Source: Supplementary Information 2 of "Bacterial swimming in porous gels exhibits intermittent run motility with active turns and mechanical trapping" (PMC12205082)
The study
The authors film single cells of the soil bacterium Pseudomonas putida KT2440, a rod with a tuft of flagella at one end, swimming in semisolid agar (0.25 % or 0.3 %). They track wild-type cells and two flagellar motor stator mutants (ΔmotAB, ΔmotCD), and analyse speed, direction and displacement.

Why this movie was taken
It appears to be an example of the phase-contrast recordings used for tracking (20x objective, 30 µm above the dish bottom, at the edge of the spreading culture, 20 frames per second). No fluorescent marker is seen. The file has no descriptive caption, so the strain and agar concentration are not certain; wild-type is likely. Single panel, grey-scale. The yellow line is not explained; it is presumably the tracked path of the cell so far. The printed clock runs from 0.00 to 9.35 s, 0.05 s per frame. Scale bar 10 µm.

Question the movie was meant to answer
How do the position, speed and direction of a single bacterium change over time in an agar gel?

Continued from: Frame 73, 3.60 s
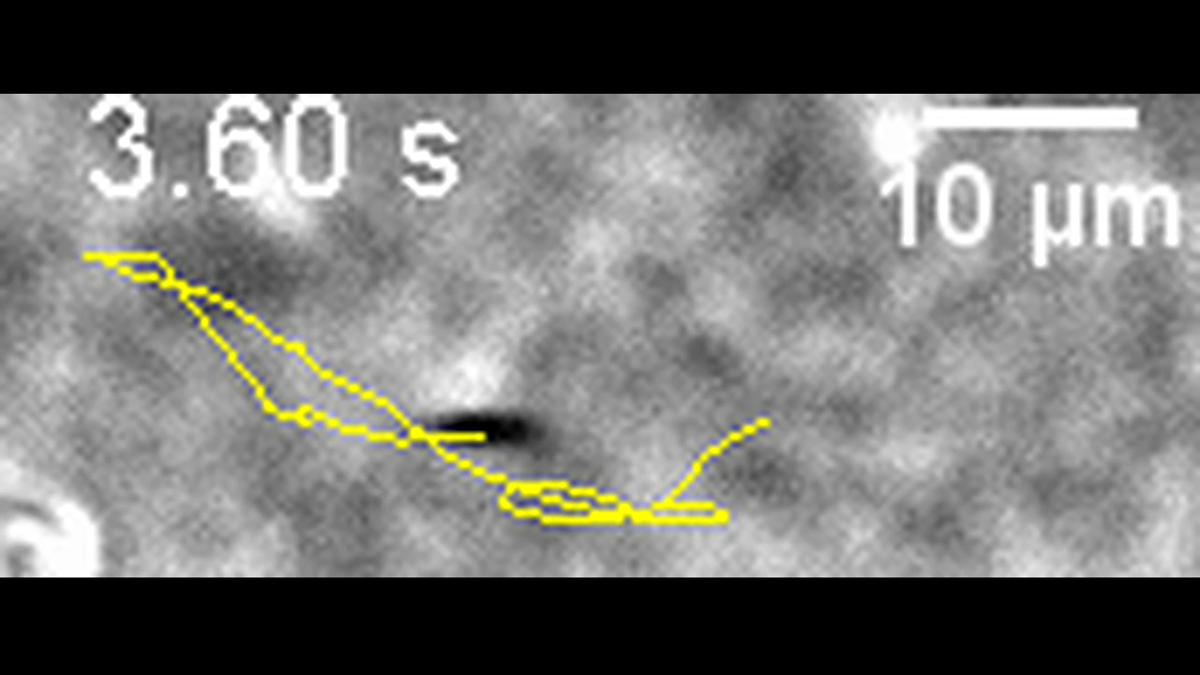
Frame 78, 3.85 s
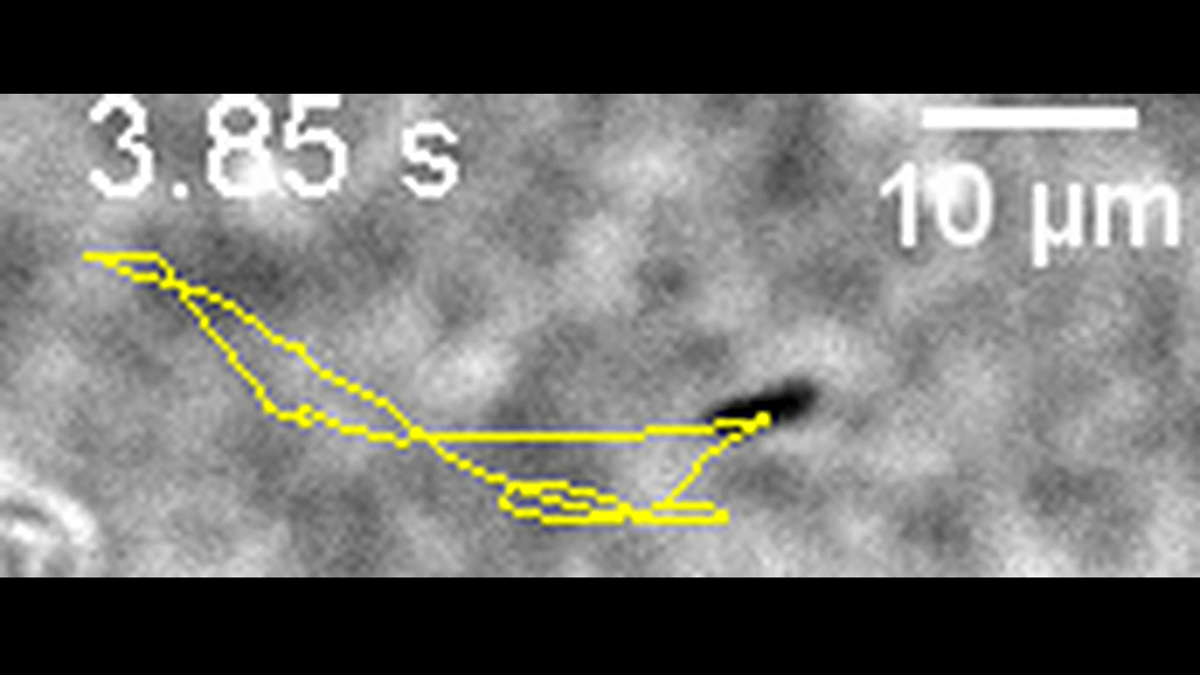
The cell makes its longest nearly straight run so far, suggesting it has found an open channel. It covers about 13 µm in 0.25 s with the same pole leading and its body aligned with the path. Speed is roughly 55–60 µm/s at first and peaks near 70 µm/s by 3.75 s, so the surge at 3.55 s was the start of a sustained run with strong flagellar thrust and little local resistance. The route passes only about 3 µm from the stretch where the cell repeatedly stalled and reversed, so resistance probably varies over a few micrometres.

By 3.85 s the cell has slowed to about 20 µm/s, and its axis has swung some 10–15° off the run. Contact with agar ahead could brake and pivot it, as before; lower thrust or a tuft rearrangement is also possible.

The cell is back within about a micrometre of its starting point by a different route. Fast swimming has thus yielded almost no net displacement, because the reversals sent it back.

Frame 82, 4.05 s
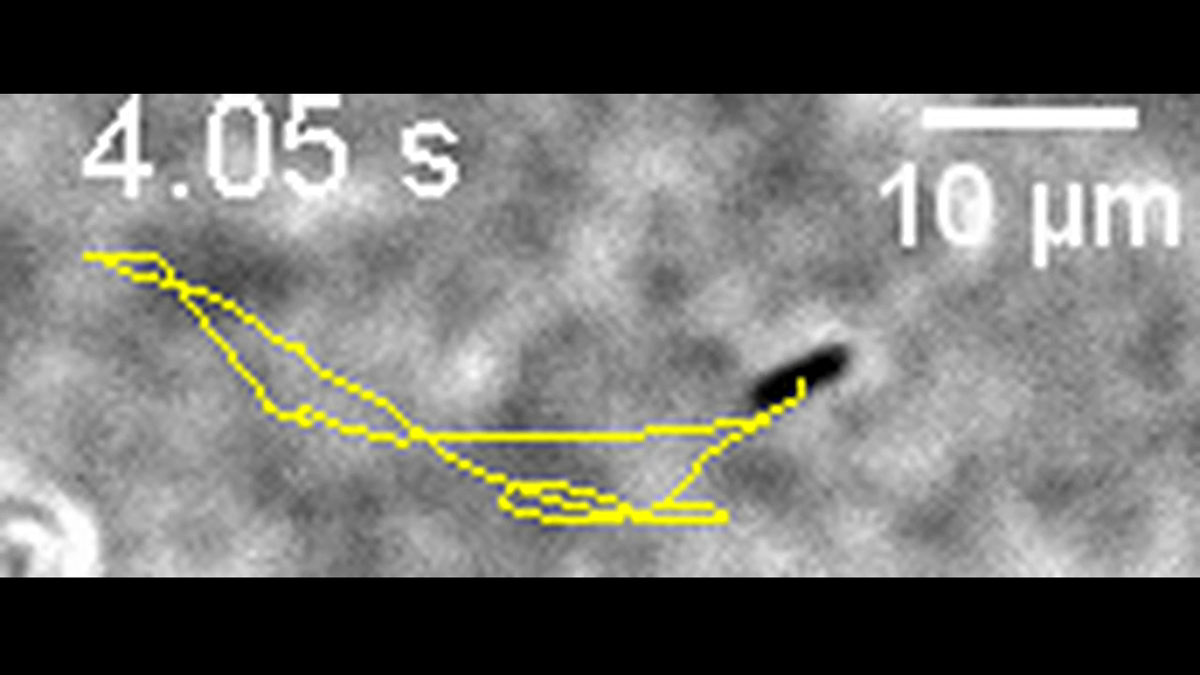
The cell's long run has ended in a stall. The agar contact suspected at 3.85 s first steers the cell rather than stopping it. By 3.90 s the axis has swung another 15–20° in the same direction, and the cell has moved about 2 µm along the new heading at roughly 40 µm/s, with the same pole leading. This recovery argues against a lasting loss of thrust at 3.85 s.

By 3.95 s it has shifted only another 0.7 µm or so, mostly sideways to its axis, and its centre then stays put until 4.05 s. A rod swimming freely would not slip sideways like this, so agar probably holds or deflects its front or flank. During the arrest the axis eases back by only about 5°, a slight pivot consistent with flagella still driving against the mesh, though elastic relaxation of the gel or a tuft rearrangement could do the same. The cell has not backed out, so there is no fourth reversal yet.

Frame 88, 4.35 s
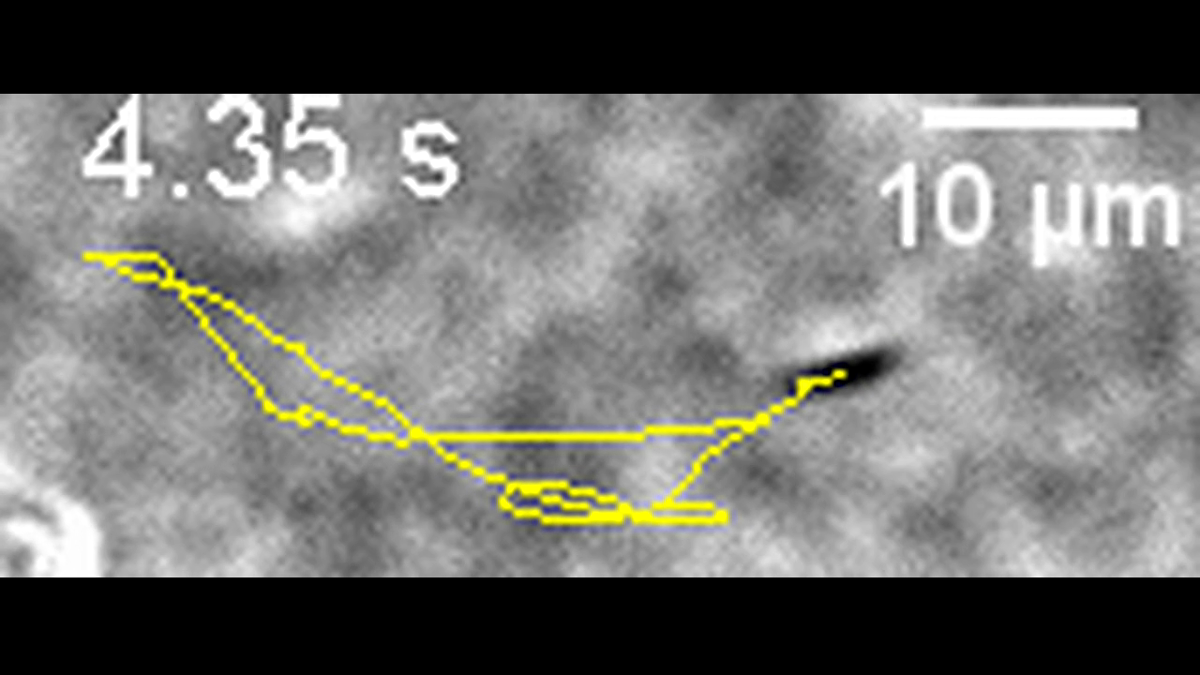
The cell stays trapped until about 4.30 s, then frees itself without reversing. The stall began at 3.95 s and lasts about 0.35 s. For most of it the body is strikingly still: between 4.05 and 4.25 s neither centre nor axis changes clearly, unlike the earlier stalls in which the rod kept swinging. The cell is probably wedged tightly enough for agar to resist flagellar thrust, although paused motors or a tuft being rearranged would also leave it still.

By 4.30 s the front pole has dipped slightly toward the heading of the earlier long run, and by 4.35 s the axis has turned about 15° in total. The cell then moves about 2 µm in 0.05 s, roughly 40 µm/s, with the same pole leading. The turn continues the slight easing seen before 4.05 s, so a small change in angle may have released the front from the mesh. The start is abrupt, but one step does not yet make a sustained run.

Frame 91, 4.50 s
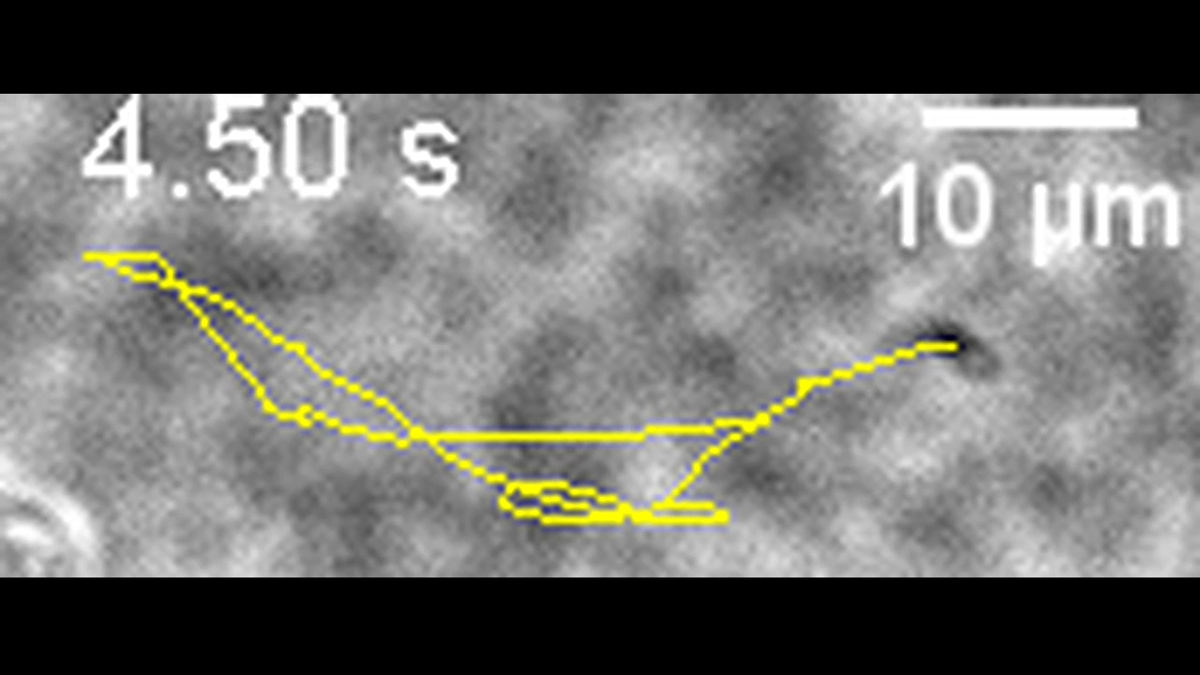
The cell turns its release into only a short dash, then slows and swings its front sharply aside, probably against another obstruction. It covers about 3 µm by 4.40 s, roughly 60 µm/s, with the same pole leading and the body aligned with the path. The escape at 4.35 s was therefore real, and the flagella could still deliver strong thrust. Over the next 0.1 s the cell slows to about 20–25 µm/s.

By 4.50 s the leading end points some 50–60° off the run, while the rear still lies along the incoming path. Agar blocking the front while the flagella keep driving would explain both the braking and the turn, though a tuft rearrangement is also possible. The bent, paler front resembles the kink at 3.25 s, which straightened at once. Rotation during the exposure, or the front tilting out of focus, is likelier than bending of the stiff cell wall, so the cell may be entering a passage at another depth. It has not backed out.

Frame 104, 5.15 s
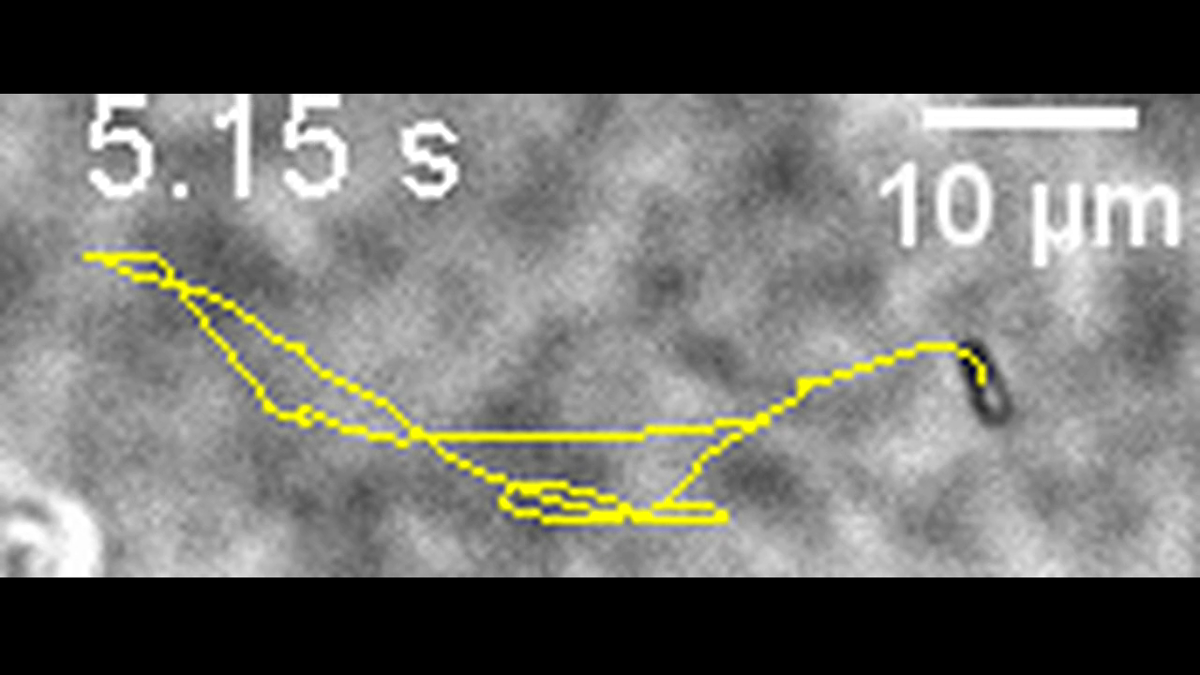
The cell completes a sharp turn and is then trapped in its longest stall so far. By 4.60 s its centre has moved about 2 µm and its axis points some 80–90° off the last run, with the same pole apparently leading: its largest change of heading without a reversal. The rod is straight again, supporting the view that the bend at 4.50 s was not bending of the wall. Its darker rear and paler front, with a bright interior, fit a slight tilt or depth change, so the front may have entered a pore out of plane.

From 4.60 to 5.15 s neither centre nor axis changes clearly. A rod this size free in water would probably jitter visibly over half a second, so agar is likely holding it on several sides; paused motors alone would not explain such stillness. Whether the flagella still turn cannot be seen. Unlike earlier stalls with pivoting, this one gives no sign yet of a search for an exit, and the cell has not backed out.

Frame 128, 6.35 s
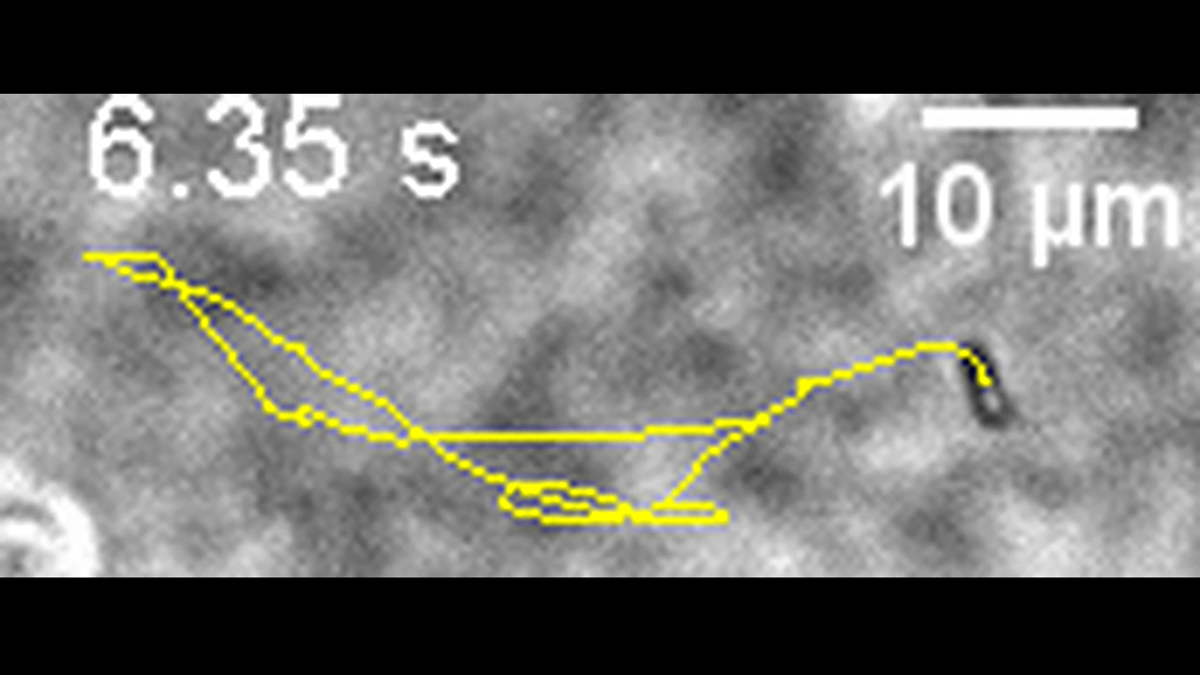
The cell stays trapped for another 1.2 s, bringing this stall to about 1.75 s, with the centre of the body shifting by no more than about 0.2 µm and its axis by only a few degrees. Agar is therefore probably wedging the rod on several sides. Earlier reversals freed this cell or let it retry, but none is visible now. Either the motors have not switched direction, or they have switched and thrust cannot dislodge a body or tuft snagged in the mesh. Stopped motors in a confined cell would look the same, so the lack of movement does not show that switching is absent.

Meanwhile a bright, blurred body, probably a second bacterium out of focus, passes about 9 to 14 µm away. Between 5.55 and 5.95 s it shifts by about 3 to 5 µm per 0.2 s, roughly 15–25 µm/s, and changes course sharply, then fades out by 6.20 s, probably into another depth. That speed suggests a swimmer; if so, nearby gel remains passable and the trap is local.

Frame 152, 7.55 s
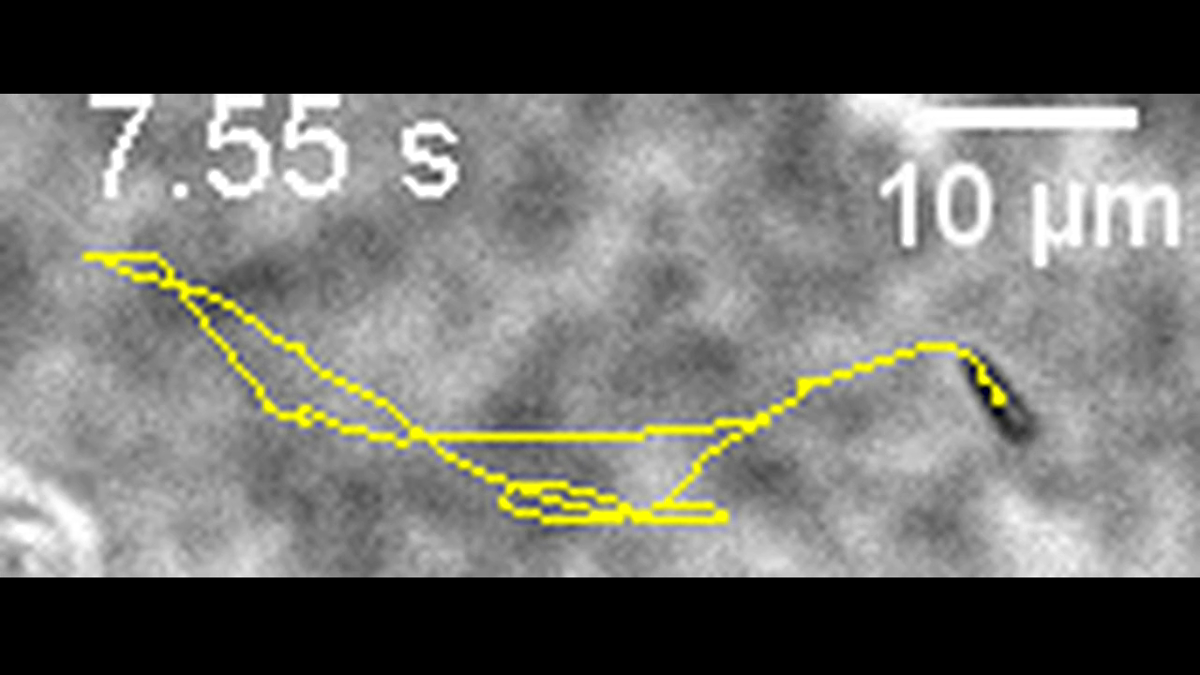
The cell shifts abruptly inside its trap but does not escape. At 6.40 s its axis has begun to swing and its rear pole juts out roughly 1 µm behind its former place, while the front blurs. By 6.45 s the cell has thrust forward, leaving its centre about 1.2 µm ahead of where it was wedged and its axis turned by 15–20°. A brief backward slip followed by a forward push of the flagella could have freed the front from one strand of agar; two quick motor switches or a sudden release of strained gel could also do this, and the slip rests on one blurred frame. The rod now looks darker and slightly longer, so it has probably levelled toward the focal plane. This supports the tilt suggested at 5.15 s, and means part of the advance may be only apparent.

From 6.50 to 7.55 s the cell shows no lasting recoil and only wobbles by a few degrees, so it is probably wedged again. Apart from that one step, it has now been held for almost 3 s since 4.60 s. No sustained reversal appears, and the frames still cannot tell stalled flagellar thrust from stopped motors.

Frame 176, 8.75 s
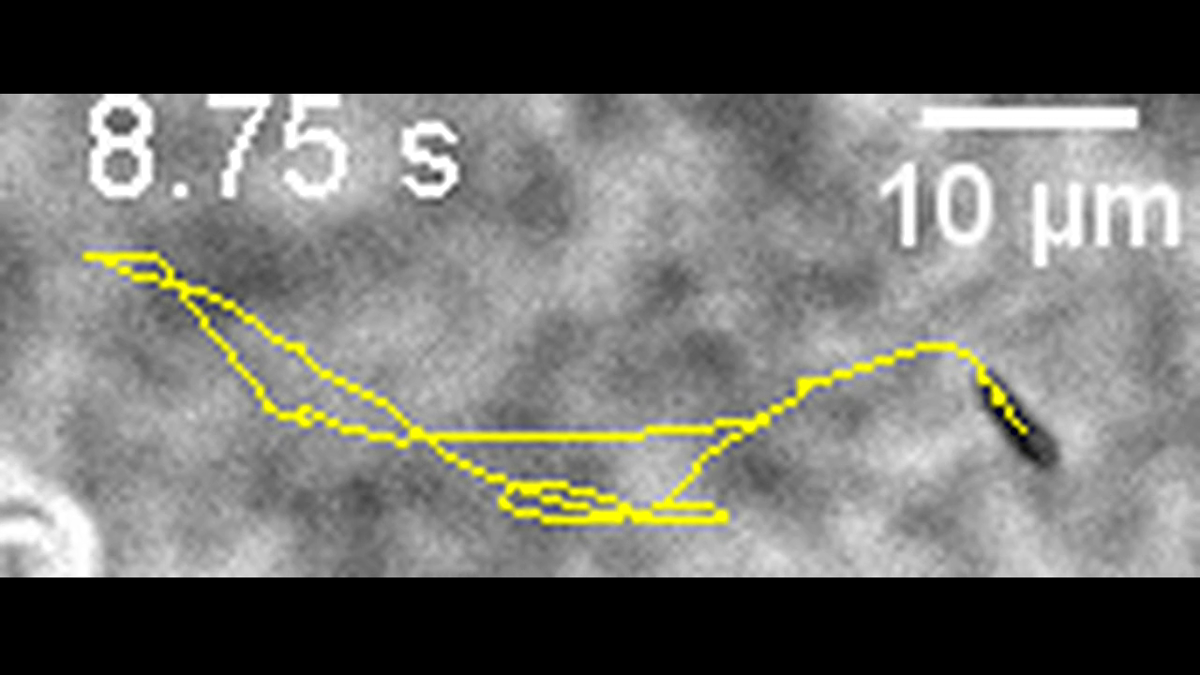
The cell wins a second small step forward but is still not free. Until 8.40 s it stays held, its centre hardly moving and its axis wobbling by about 5° and back. Between 8.40 and 8.55 s it then advances about 2 µm, most of it within 0.05 s at about 30 µm/s, with the same pole leading. By 8.75 s it has gained nothing more, and the rod has eased back by about 0.3 µm.

Unlike the step near 6.45 s, this one runs along the body axis with almost no turning, so the rod slid deeper into a passage it already faced. A jump at swimming speed, following another forward step by the same pole, is easier to explain by flagella still thrusting until a strand of agar yields than by motors stopped throughout; motors that restart briefly, or a shifting gel, remain possible. The slight recoil fits an elastic mesh pushing back. Wedged for most of 4 s since 4.60 s, the cell still shows no sustained reversal.

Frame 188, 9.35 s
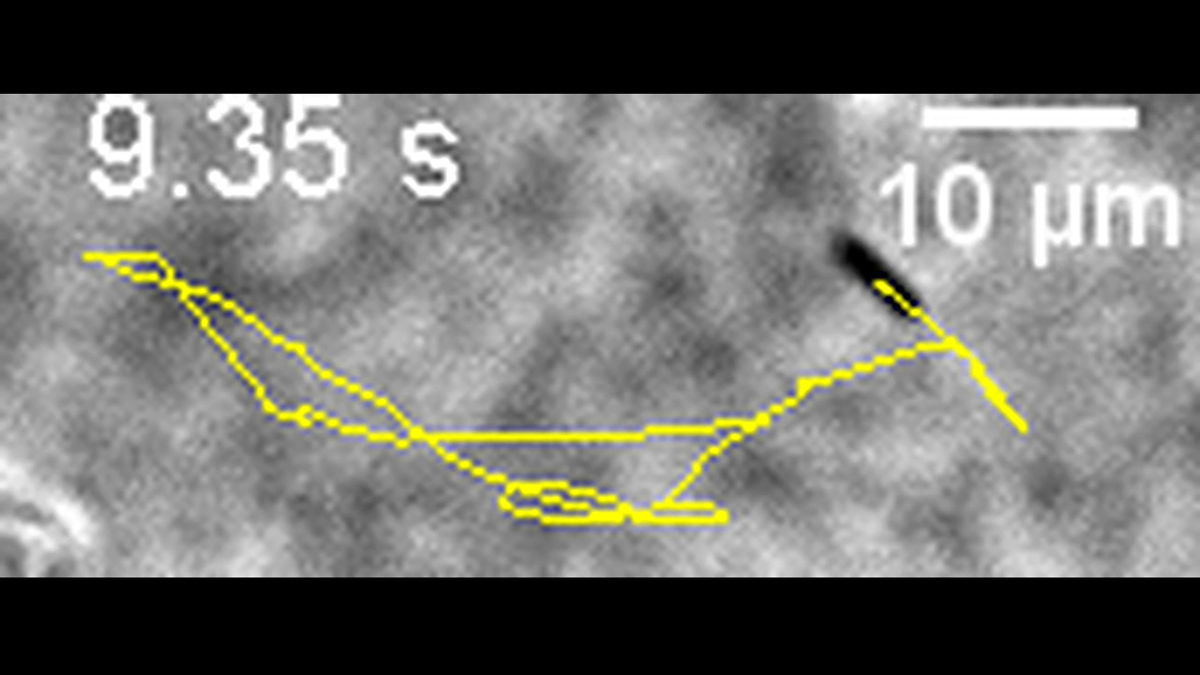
The cell reverses for the fourth time and backs out of the trap that had held it since 4.60 s. It is still lodged at 8.85 s, but by 8.95 s its centre has retreated about 3 µm along its own axis with the former rear pole leading and almost no turning, so this is no U-turn. A motor switch restoring the original leading pole is the likeliest cause, although a body or tuft working loose would also fit. In other recordings of this species in agar, trapped cells often must reverse to leave, because many cavities have only the exit they entered by (PMC13507469). So prompt an exit suggests that the motors had probably not made a lasting switch earlier in the stall.

The cell pauses until 9.05 s, swings about 20° by 9.15 s, then runs about 4 µm at roughly 40 µm/s, its axis turning partly back. Instead of rejoining its incoming route, it leaves it by about 60°, so backing out again gives access to new pores. From 9.25 to 9.35 s it barely moves. The recording ends in another stall, so lasting escape from this region is untested.

